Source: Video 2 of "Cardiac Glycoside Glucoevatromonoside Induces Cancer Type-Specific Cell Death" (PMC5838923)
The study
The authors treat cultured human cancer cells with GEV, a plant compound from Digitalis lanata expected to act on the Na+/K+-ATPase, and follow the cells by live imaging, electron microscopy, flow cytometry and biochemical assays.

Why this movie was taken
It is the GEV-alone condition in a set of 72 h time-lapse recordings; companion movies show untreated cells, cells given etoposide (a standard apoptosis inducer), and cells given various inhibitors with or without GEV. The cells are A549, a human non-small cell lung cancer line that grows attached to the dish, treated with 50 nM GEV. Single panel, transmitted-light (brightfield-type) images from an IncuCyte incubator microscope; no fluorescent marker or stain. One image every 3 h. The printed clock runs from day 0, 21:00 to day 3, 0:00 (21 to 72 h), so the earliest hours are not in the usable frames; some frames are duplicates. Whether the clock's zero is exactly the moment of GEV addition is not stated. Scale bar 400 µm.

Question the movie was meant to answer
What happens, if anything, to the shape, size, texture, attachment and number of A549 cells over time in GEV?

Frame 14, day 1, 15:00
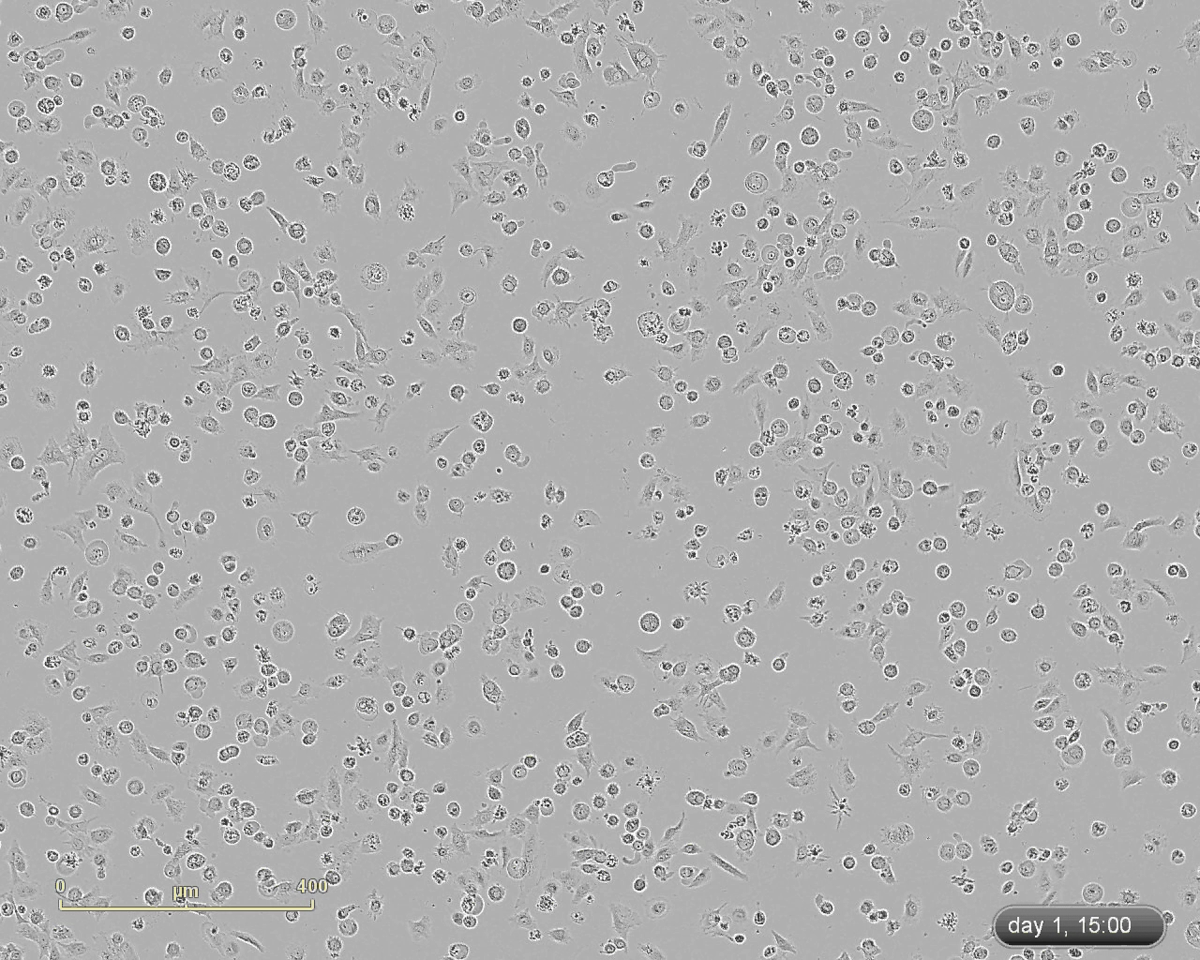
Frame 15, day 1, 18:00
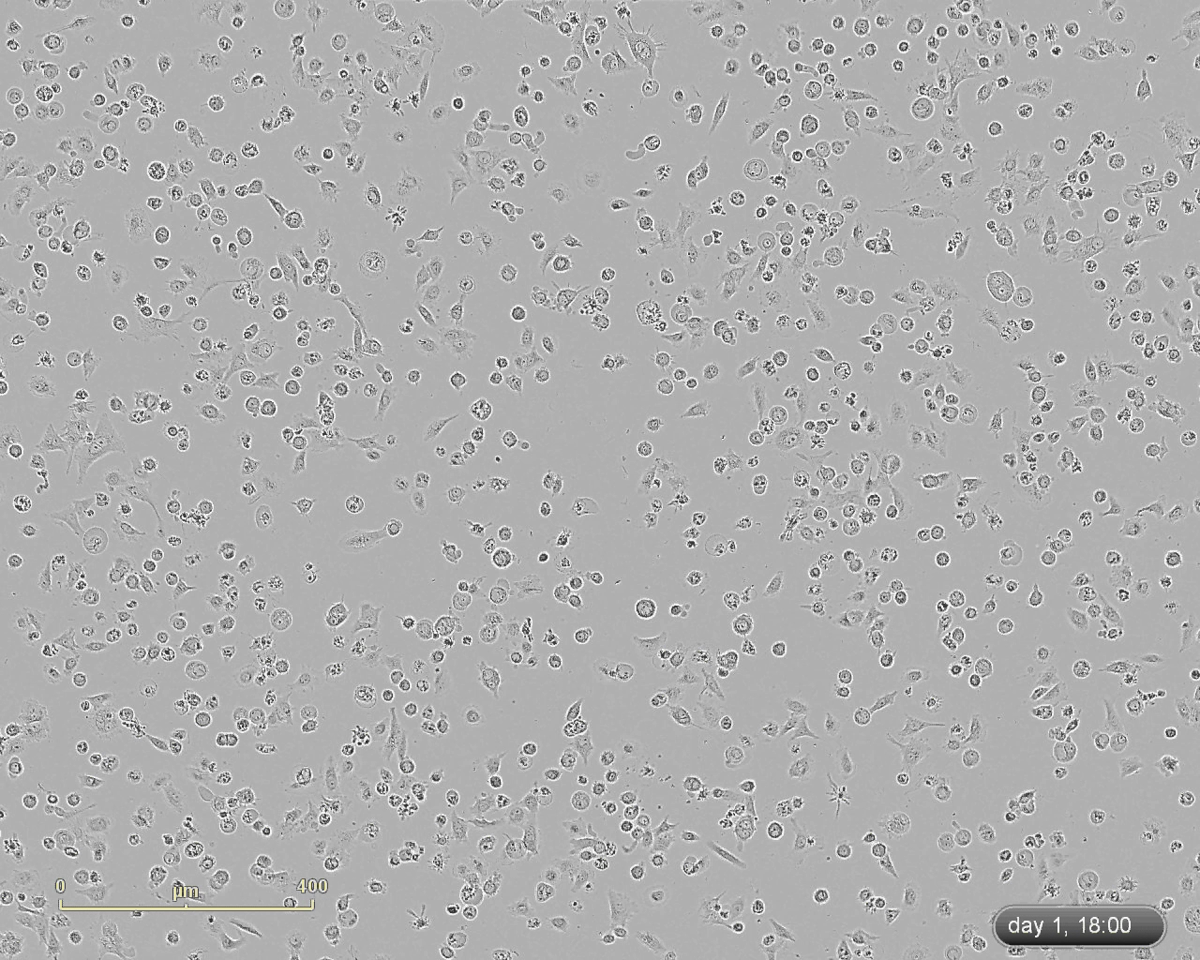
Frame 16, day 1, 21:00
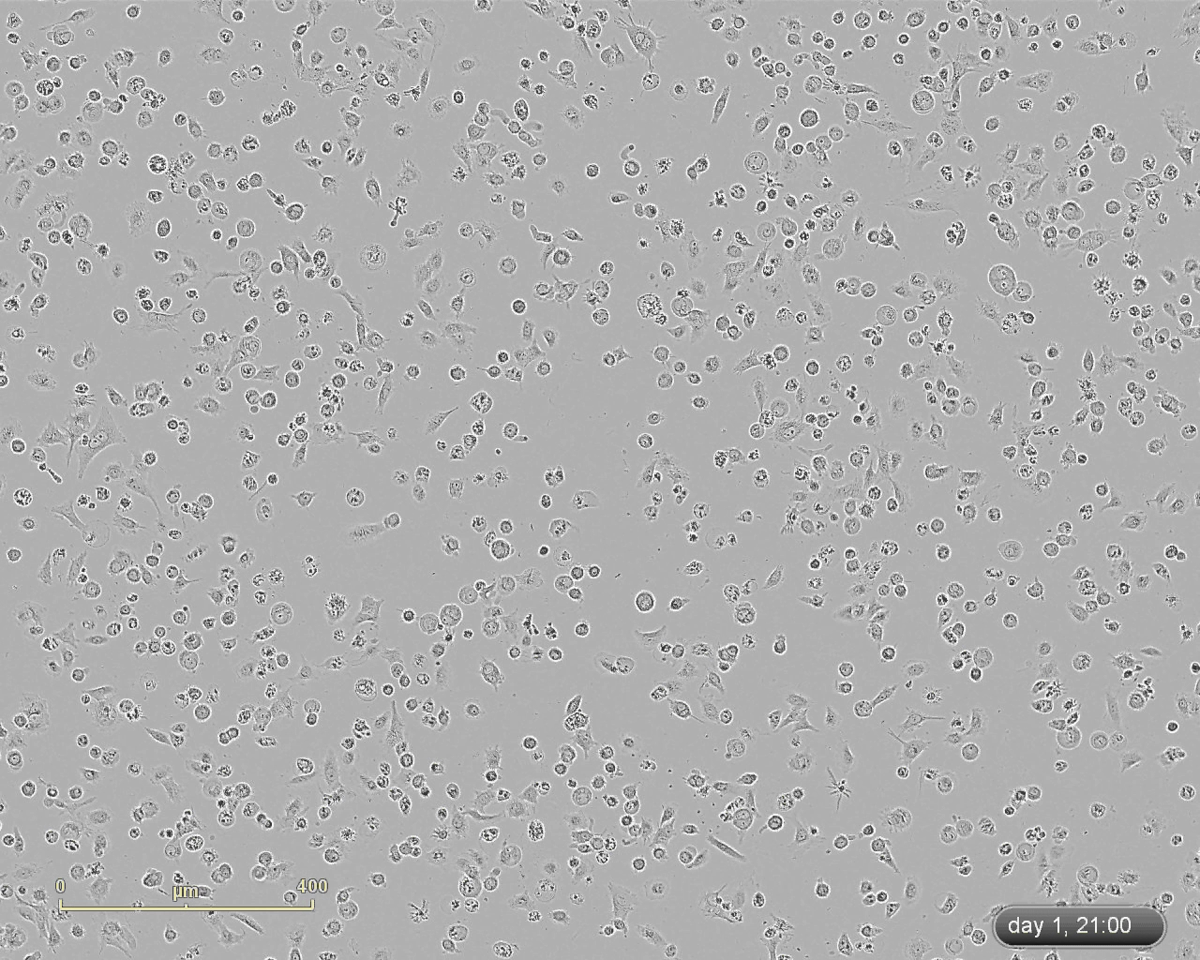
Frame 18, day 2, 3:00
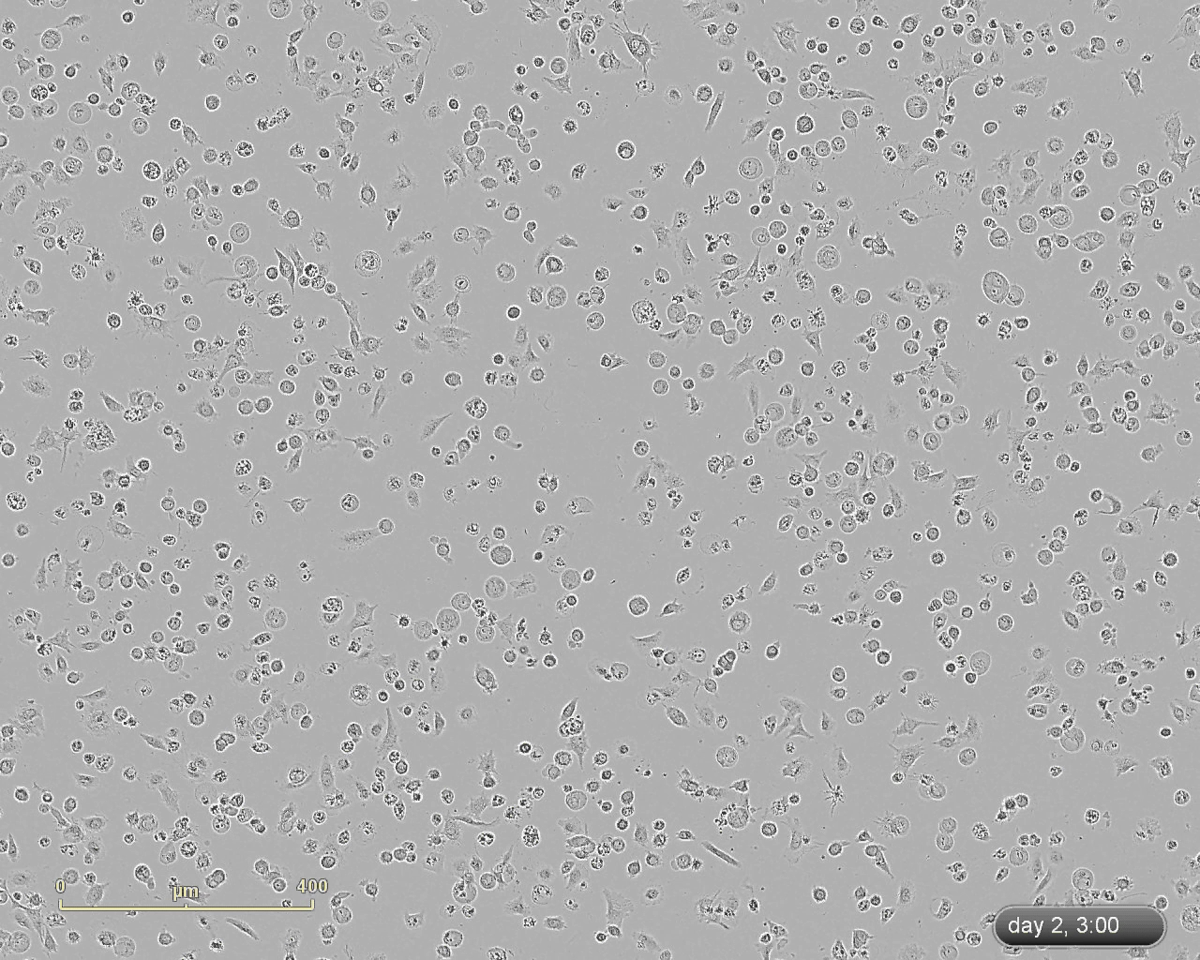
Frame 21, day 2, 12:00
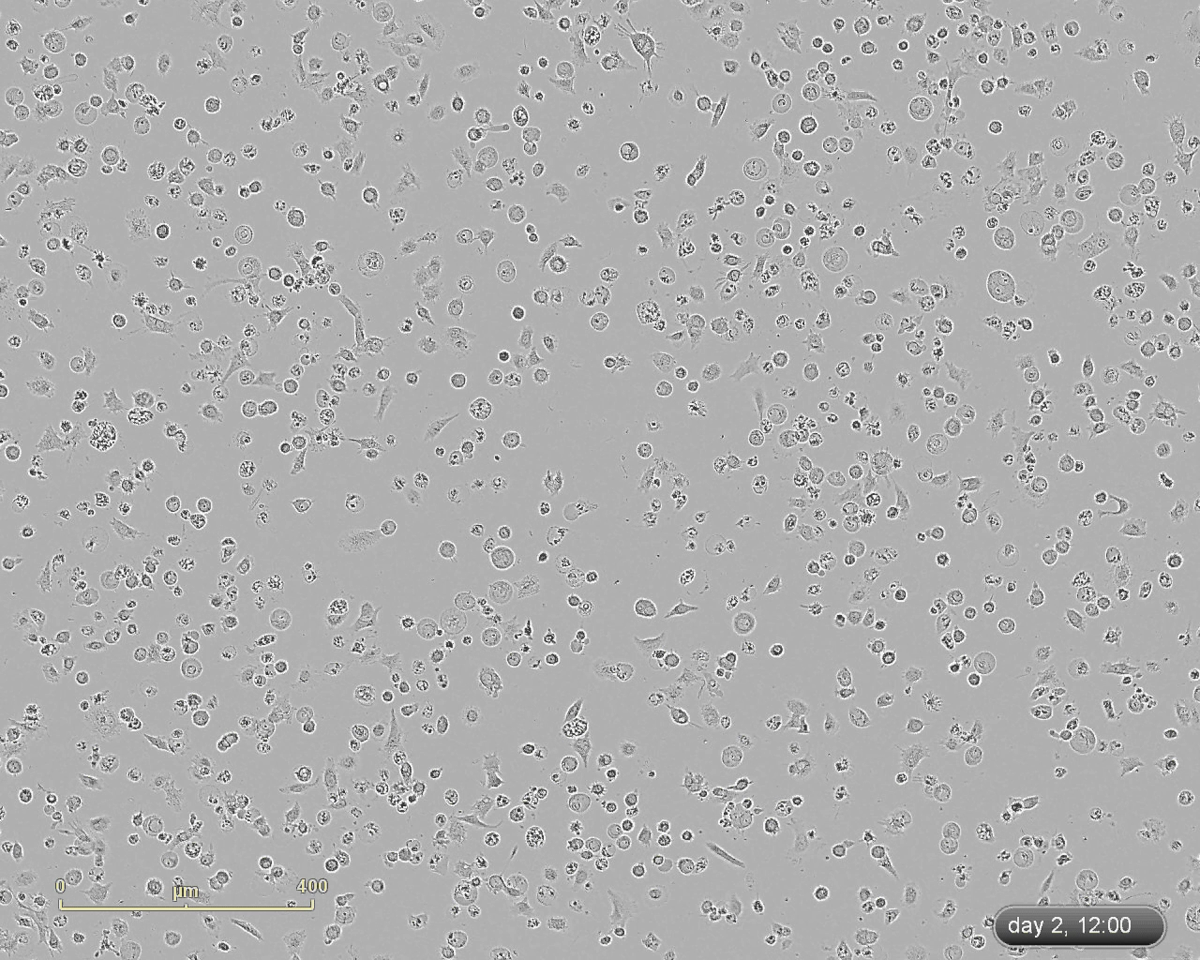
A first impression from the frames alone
Two opposite death shapes, contraction with blebbing and swelling with lysis, run side by side in one A549 population under a single GEV dose. Seen: from frame 14 some cells pale and widen into sharp-edged discs that later become faint envelopes. Other cells a few diameters away contract into knobbly clusters or compact bodies, and spindle cells are still contracting at frames 22 to 25. Established: Na+/K+-ATPase block can raise cell Na+ and cause swelling if Na+ gain exceeds K+ loss, whereas apoptotic volume decrease needs net K+ and Cl- loss. Inference: the sign of the volume change may be set cell by cell, by the balance of K+ loss against Na+ and Cl- entry or by caspase state, so one drug may give two outcomes. They could also be successive stages of one process.

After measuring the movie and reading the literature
One drug, two death shapes in cancer cells
In one dish of lung cancer cells given one dose of a heart-drug-like plant compound, some cells shrink into knobbly clusters while close neighbours balloon into pale discs and burst; in the one companion movie with a caspase blocker there are clearly fewer knobbly clusters, but ballooned cells are still there.

What cannot be told comes first. These movies carry no ion, caspase or membrane-leak signal, there is one field per condition, and frames are 3 h apart. The reader's proposal that ion balance or caspase state sets the direction of volume change is untested here.

The observation itself holds. After 50 nM GEV, A549 cells die in visibly different shapes a few cell diameters apart. Some become knobbly clusters or dark compact bodies. Others pale, widen into sharp-edged discs and collapse, within one 3 h interval, to a faint envelope. Widening is real in several cells that had already rounded, for example 22 to 28-30 um and 28 to 37 um. It begins by 21-30 h, before frame 14. Discs or ghosts were 20 in four hidden GEV windows and 0 in 16 windows from four movies without GEV. Knobbly clusters are not GEV-specific.

Two fates or two stages? Of 26 readable discs, one had a visible knobbly stage, but about 22 first rounded up or carried large smooth bulges. Of 36 random compact or knobbly objects at 39 h, about 24 never ballooned by 72 h, six were or became discs, two swelled after contracting and four were unclear. So the shapes are partly separable and also overlap; a staged process remains a serious rival.

The companion movie with GEV plus the caspase blocker zVAD helps. Knobbly clusters fell from 19/40 to 5/40 at 69 h and from 21/48 to 2/48 at 48 h with labels hidden. A classifier trained only on GEV tiles and checked on held-out ones gave a smaller fall over the whole fields: 190/481 to 89/506 at 48 h and 201/495 to 116/524 at 69 h. Discs persisted, at 20 against 17 and then 20 against 11. Against this, an earlier crude texture count showed no fall, or the opposite, but it failed its positive control. Well-to-well variation is not excluded.

The core idea is in the source paper, which says apoptotic and non-apoptotic features may coexist in subpopulations or the same cell and shows zVAD removing annexin V staining without saving viability. Ouabain 'hybrid death' and 'oncosis' are close precedents. What is left as new is modest: cell-by-cell traces, and a shape-specific effect of zVAD in one pair of fields that sits awkwardly with the paper's statement that zVAD did not prevent morphological alterations. Replicate wells imaged every 5-10 min with a caspase-3/7 reporter and an impermeant DNA dye would decide it.

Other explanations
1. Successive stages of one process (round/bulge, swell, lyse), with compact cells merely earlier: about 0.33. For: about 22 of 26 discs first rounded or bulged. Against: about 24 of 36 compact/knobbly cells did not swell within 33 h; the movie ends at 72 h, so later swelling is open.
2. Swelling as late secondary necrosis after caspase-driven blebbing (the stated refuter): about 0.08. For: cells 12, 27 and 32; smooth bulges are a kind of bleb. Against: 25 of 26 without a knobbly stage; discs persist with zVAD. Caspase state itself untested.
3. Discs as large flat cells rounding: about 0.03 in general, likely for cell 5. Against: cells 3, 6, 11, 24 widened after rounding.
4. Focus, drift or compression artefact: about 0.01. Discs are 0 in 16 windows without GEV.
For the zVAD difference alone, well-to-well variation is a live rival: the two hidden samples and the classifier all use one pair of fields, and p values (0.001; 6e-6) describe cells, not experiments.

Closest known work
PMC5838923 (opened; source) is nearest: it already proposes coexistence in subpopulations or the same cell. Left as new: cell-by-cell traces of both shapes and a fall in the knobbly shape under zVAD with ballooning still present.
PMC4190379 (opened in passages): ouabain in LN229 glioblastoma, swelling at 3-6 h then K+-dependent volume loss, both feature sets in the same cells. Differs: successive, bulk volumes.
PMC7498651 (opened in passages): review of ouabain 'oncosis', swelling plus apoptotic markers; says the Na+/K+ shift alone is not sufficient, against the reader's ion-balance account.
PMC6769836 (abstract only): azide causes oncosis and zVAD-blockable apoptosis together; different agent, flow cytometry.

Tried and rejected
Hough circle detection missed faint discs. Circle fits on ghosts dropped. First automated granule count gave no or opposite difference between GEV and GEV+zVAD and lacked a positive control: it scored visibly knobbly GEV no higher than untreated; kept as evidence against, replaced by the classifier tested on held-out scored tiles. The classifier also calls many objects knobbly in untreated at 69 h (213/459), where it sees debris and piled spread cells, so only the GEV versus GEV+zVAD comparison is used. 'All discs come from knobbly cells' rejected; 'artefact' rejected. GEV with PARP, necroptosis, autophagy or calpain inhibitors not opened (five-movie limit). Video8's match to its legend is uncertain because two legends are numbered 7.

